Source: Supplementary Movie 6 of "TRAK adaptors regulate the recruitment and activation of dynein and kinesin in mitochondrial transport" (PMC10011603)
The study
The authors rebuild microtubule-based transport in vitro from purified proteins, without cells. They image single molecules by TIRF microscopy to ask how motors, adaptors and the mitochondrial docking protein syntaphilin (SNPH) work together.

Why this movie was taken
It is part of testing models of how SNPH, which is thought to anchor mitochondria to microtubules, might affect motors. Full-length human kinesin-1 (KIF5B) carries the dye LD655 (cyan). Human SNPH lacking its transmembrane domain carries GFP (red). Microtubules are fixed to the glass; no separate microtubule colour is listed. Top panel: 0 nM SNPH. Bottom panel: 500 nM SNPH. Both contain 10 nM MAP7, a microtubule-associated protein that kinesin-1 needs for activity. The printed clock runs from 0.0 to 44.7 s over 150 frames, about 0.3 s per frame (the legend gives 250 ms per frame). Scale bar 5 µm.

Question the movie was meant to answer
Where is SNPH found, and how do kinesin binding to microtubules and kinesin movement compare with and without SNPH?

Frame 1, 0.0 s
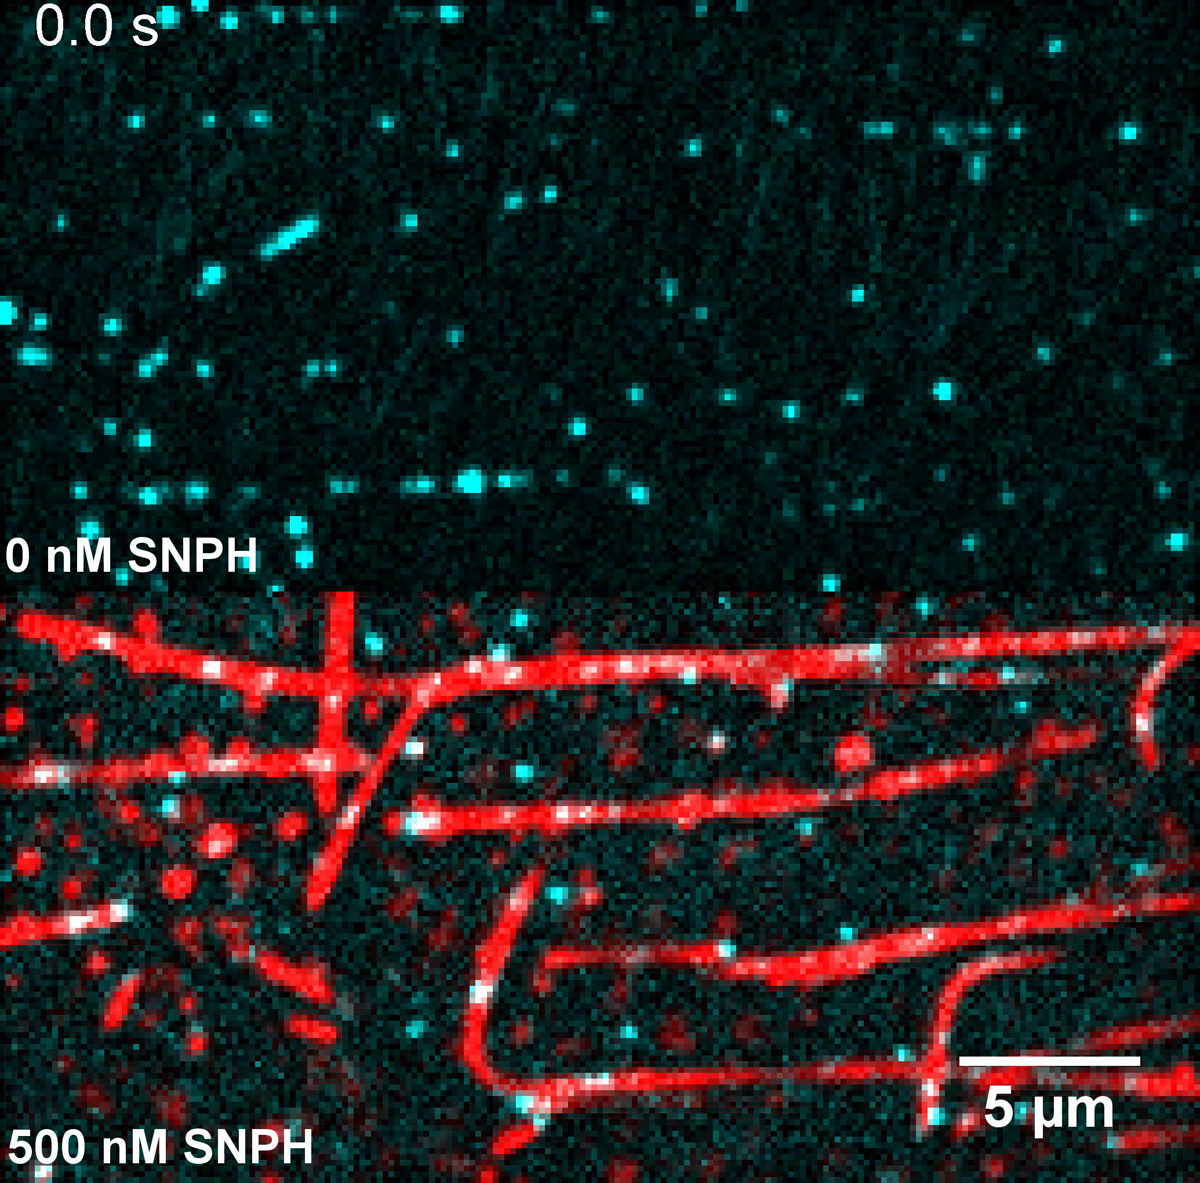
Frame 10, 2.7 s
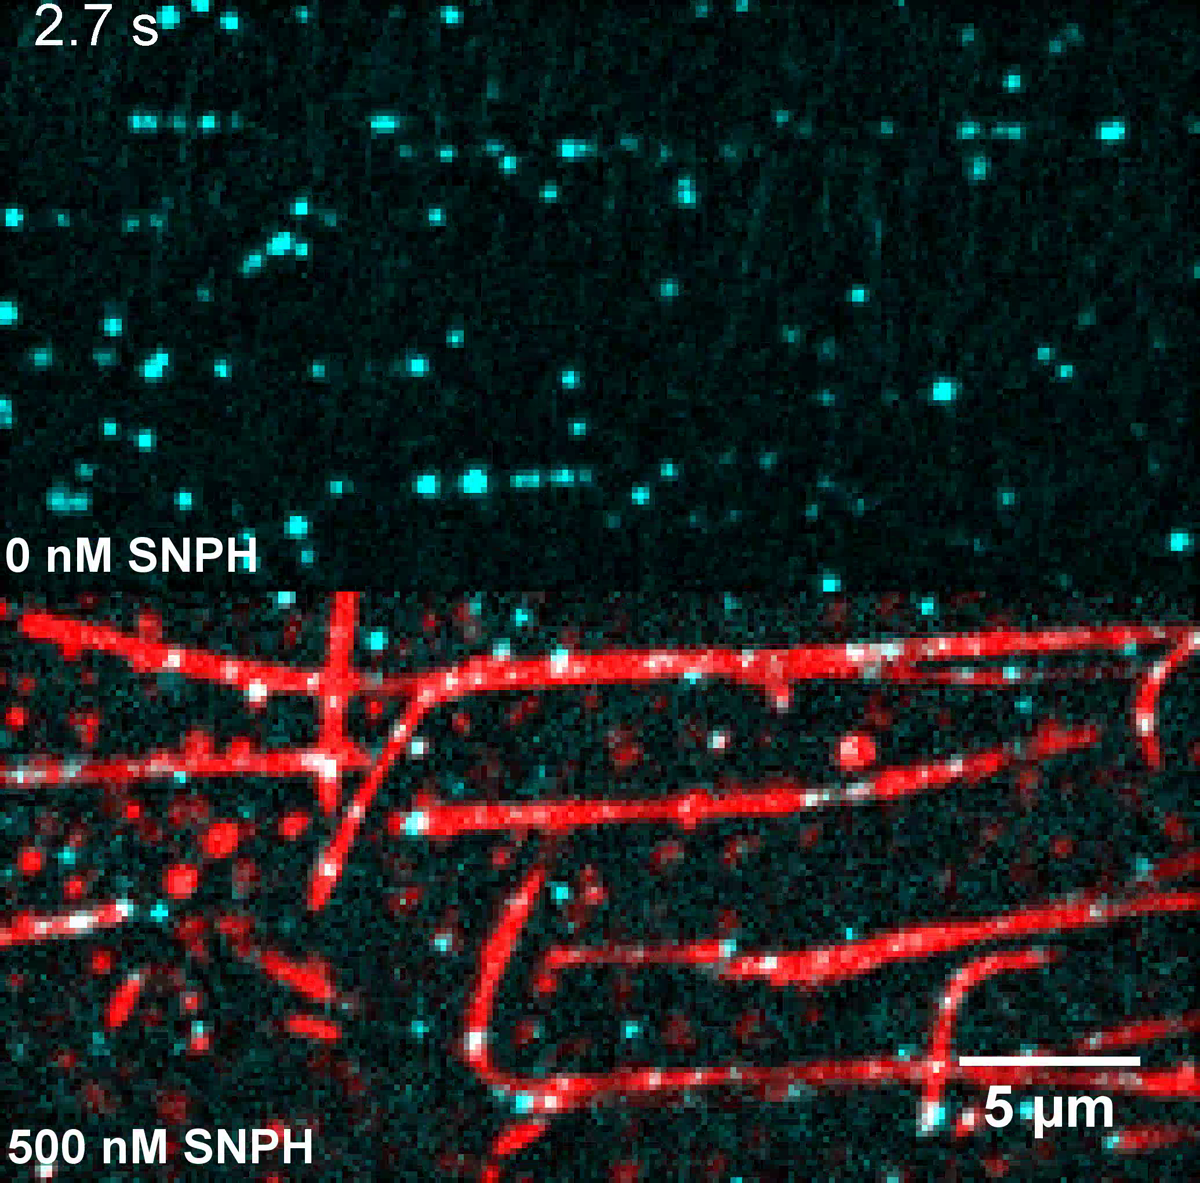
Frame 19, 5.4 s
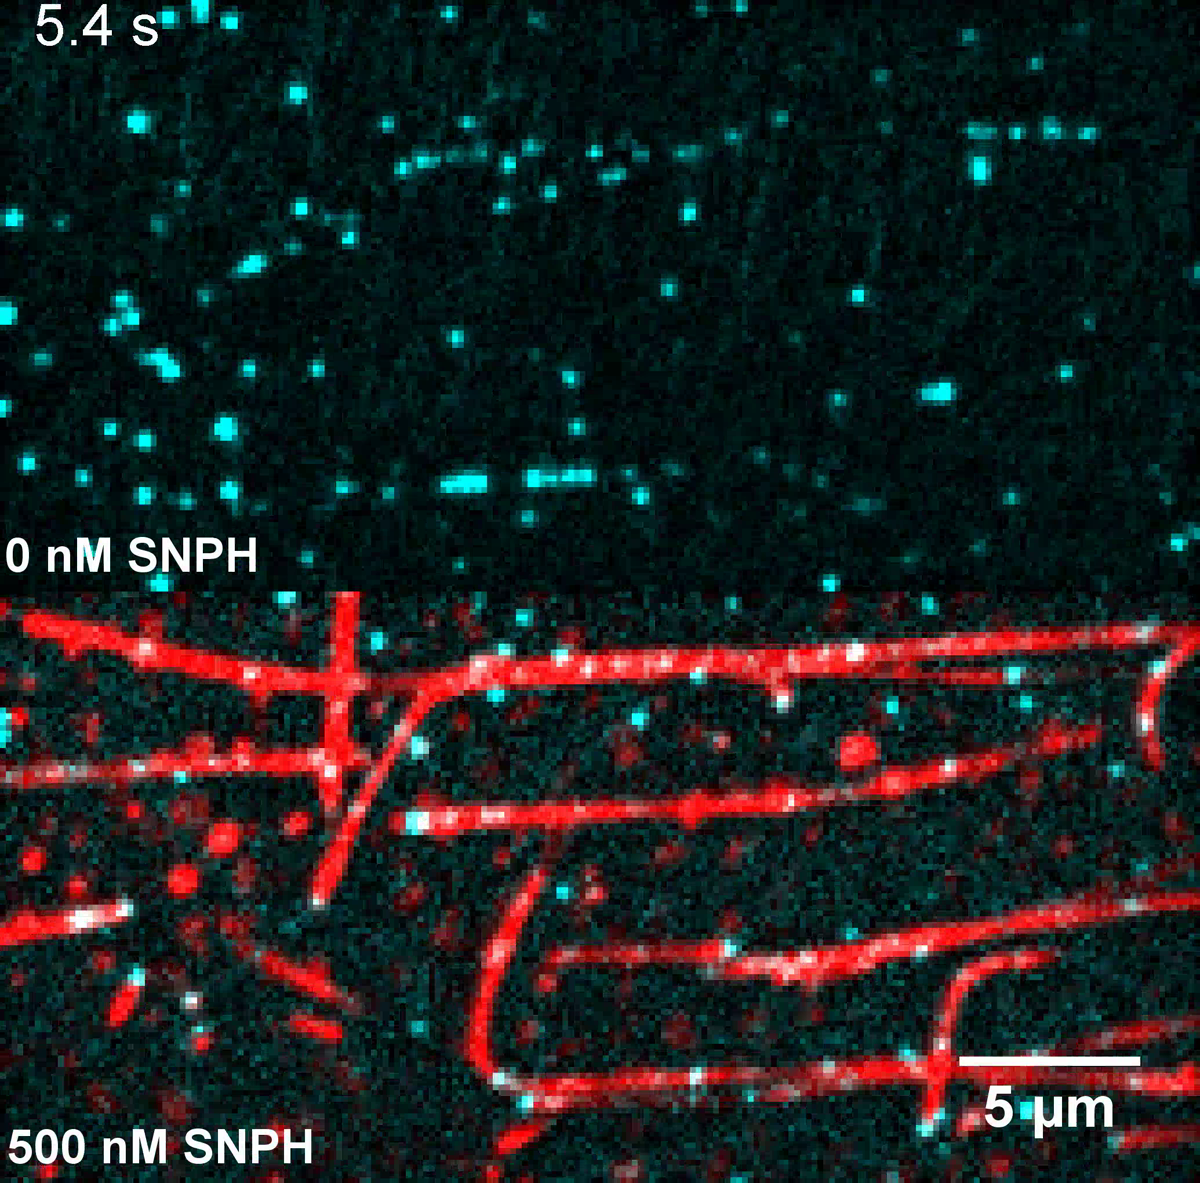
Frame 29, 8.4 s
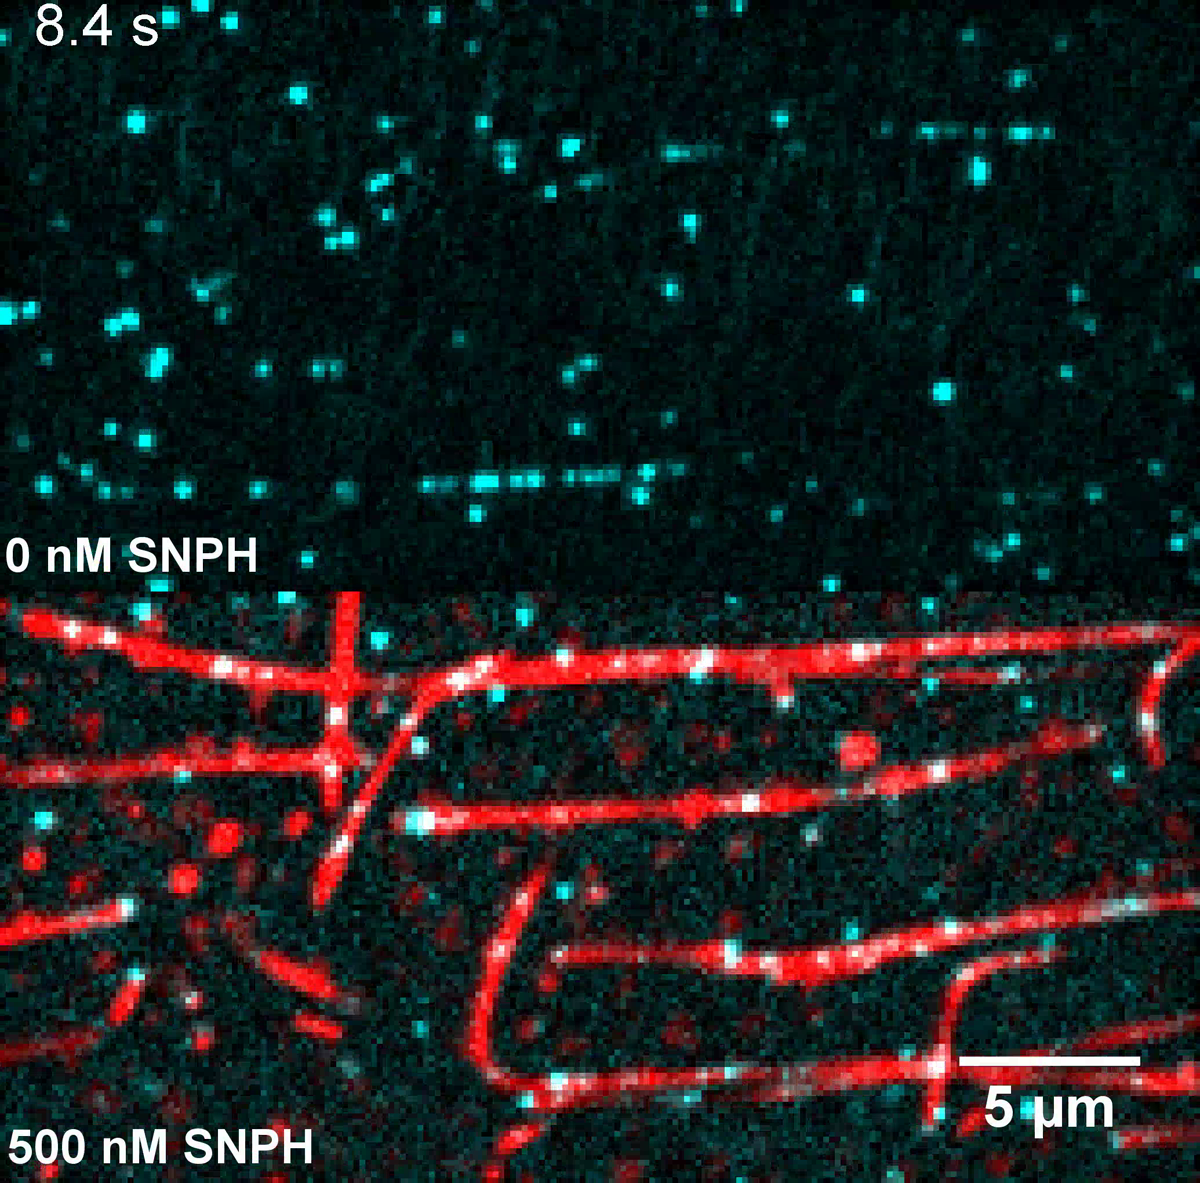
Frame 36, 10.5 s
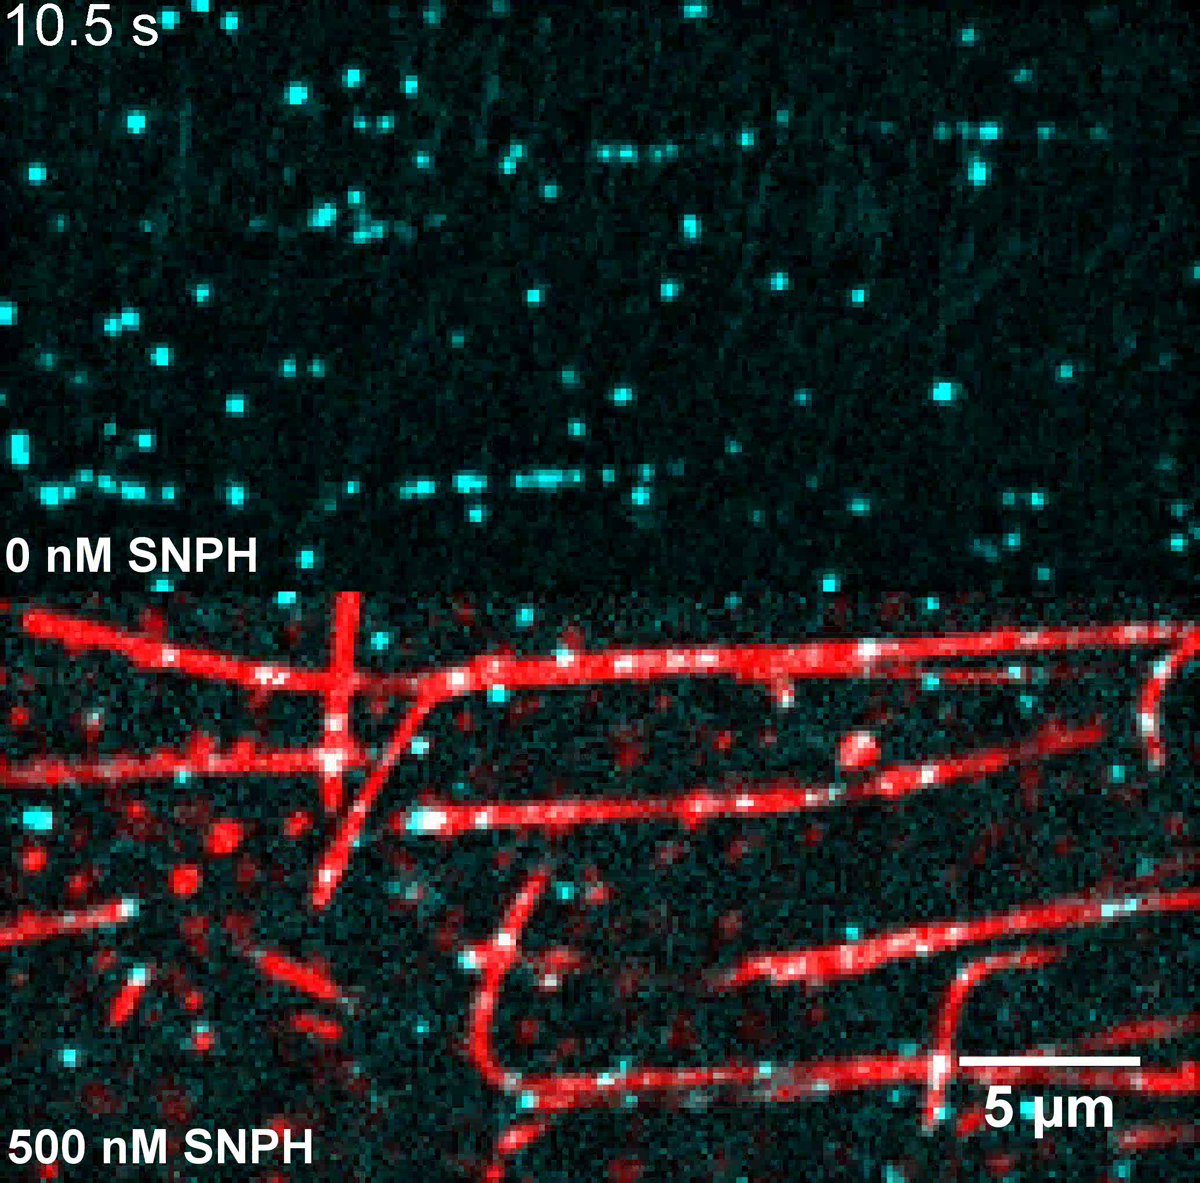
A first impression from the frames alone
Kinesin accumulates at filament tips that carry little SNPH. Seen: at several tips the kinesin signal is strong but the SNPH signal under it is weak or absent, whereas kinesin on the shafts overlaps a strong coat. At the middle filament this is present from the start. From about frame 107 the kinesin patch extends roughly 1 µm past the visible coat as a short line of puncta and stays there to the end. Inference: SNPH may bind microtubule ends poorly (different lattice, tapered protofilaments), or crowded kinesin may displace it there. Motors arriving slowly through the coat would then be held at an uncoated plus end. The notes treat these spots only as plus-end queues and do not ask why SNPH is missing.

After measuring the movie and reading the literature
Kinesin at filament tips that look SNPH-poor
Kinesin motors do collect at some filament ends in the movie, but after correcting a small colour misalignment only 1 of 7 ends measured clearly has kinesin lying more than a camera pixel outside the syntaphilin coat, so a general lack of coat at ends is not shown.

The first reader saw kinesin collecting at filament tips that seemed to lack syntaphilin (SNPH), and proposed that SNPH binds ends poorly or is pushed off by crowded motors. The deciding tests, a microtubule label and SNPH without kinesin, do not exist here, so cause is untested.

What is seen: kinesin does accumulate. Motors run into the middle filament's left end and stay, and bright kinesin marks the L-bend, a rod and a lower-left stub.

The missing coat is weaker. Blur lowers a complete coat to half height exactly where an end-bound motor sits, so a saturated kinesin spot looks cyan even there. The colours are also misregistered: kinesin is shifted about 0.06 µm left and up, with the same sign on 13 of 13 shafts. After correction, kinesin lies more than one camera pixel outside the SNPH half-height at 1 of 7 tips, the stub (0.18-0.43 µm). The middle tip is borderline late (0.11 µm, poor fit). L-bend and rod are within 0.14 µm, and at the right-hand L, bent and still loose filaments kinesin is inside the coat. None of the reader's three named sites passes one pixel.

The loose filament is coated under its kinesin while still; colours part only once it swings from frame 50, and colours were time-shared. A spot steady at frames 90-94 is not explained by motion alone.

The line past the middle tip is two abrupt landings, around frames 72 and 105, oblique to the filament. The outer resembles other landings on glass; the inner is too close to the tip for chance to be a good account.

Displacement is mixed. For it, SNPH falls to about 0.4 at three tips while 6 of 7 kinesin-poor ends hold, and offsets grow with time. Against it, the kinesin-poor L-arm falls to 0.46, 29.5% of unclipped kinesin-poor SNPH pixels fall to 0.43 or lower, SNPH does not drop under kinesin on shafts, and the stub loses SNPH mostly before kinesin arrives.

What remains is the stub and the middle tip, where SNPH is dim under kinesin and brighter on both sides. A gap, a splayed end, SNPH on glass, or true depletion all fit. No other movie can test it, and the paper does not discuss it. The nearest precedent is MAP7 evicting tau where kinesin-1 gathers. Lasting end retention is unusual for kinesin-1, but that concerns the queue, not the coat.

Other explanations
1. Crowded kinesin displaces SNPH (about 8%). For: SNPH loss to about 0.4 at three kinesin-rich tips while most kinesin-poor ends hold; outward offset grows with time at several tips. Against: rod gains kinesin at frame 13 with no lasting loss (114 to 99, SD 21 after); the stub loses most SNPH before kinesin rises; on shafts SNPH is 0.6-5.9 units higher, not lower, under kinesin; kinesin-poor L-arm falls equally (0.46). Kinesin titration, the needed test, cannot be run.

2. SNPH binds ends poorly by itself (about 7%). For: stub, middle dip. Against: three tips coated past the kinesin; middle tip coated early (R about 200). Needs SNPH without kinesin; cannot be run.

3. Filament gap, splayed end, or separate SNPH on glass beyond the end (about 20%, for the middle tip and stub). For: SNPH on both sides of the kinesin; new puncta oblique to the axis. Against: nothing decisive; needs a microtubule label.

4. Loose filament only: motion between time-shared colours, with lift off the surface (likely). For: white and coated while still, separated once swinging from frame 50. Against: a compact cyan spot looks steady at frames 90-94 beside a dim coat, so lift or glass adsorption is also needed; exposure order and lag are not given.

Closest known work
Nearest: PMC5902456 (opened, passages): MAP7 evicts tau and recruits kinesin-1 to the same sites. Same: one MAP leaving where kinesin gathers. Differs: tau, lattice patches, minutes; not SNPH, not ends. What would be new is SNPH depletion at plus ends, and that is not established here.
PMC10011603 (opened, source): same data, nothing on ends.
PMC6899999 (opened, passages): kinesin-1 motor rkin430 stays at ends at most about 0.46 s, so a lasting queue is unusual; different construct, no SNPH.
PMC6139881 (opened, passages): kinesin-1 crowding model; states long end dwelling is known for kinesin-8 and -4 but, to its authors' knowledge, not kinesin-1.
PMC13128492 (opened, passages): tau envelopes as barriers that shorten kinesin-1 walks; no SNPH.

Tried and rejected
Whole-field correlation gave a near-flat 0 to -1 px and missed the shift; shaft cross-profiles found it. Repeated frames or a global jolt near frame 105: none. Cross-talk: several glass-bound kinesin spots read R of 10-25, so cyan without red is possible. SNPH loss under kinesin on shafts: none. Threshold edges replaced by fits because SNPH is clipped. Glass landing as the full explanation of the middle-tip line: dropped, since the inner punctum is too close for chance. Automatic tracking of the loose filament after frame 49 failed (centroid SD 215 px); only frames 1-49 and images are used.

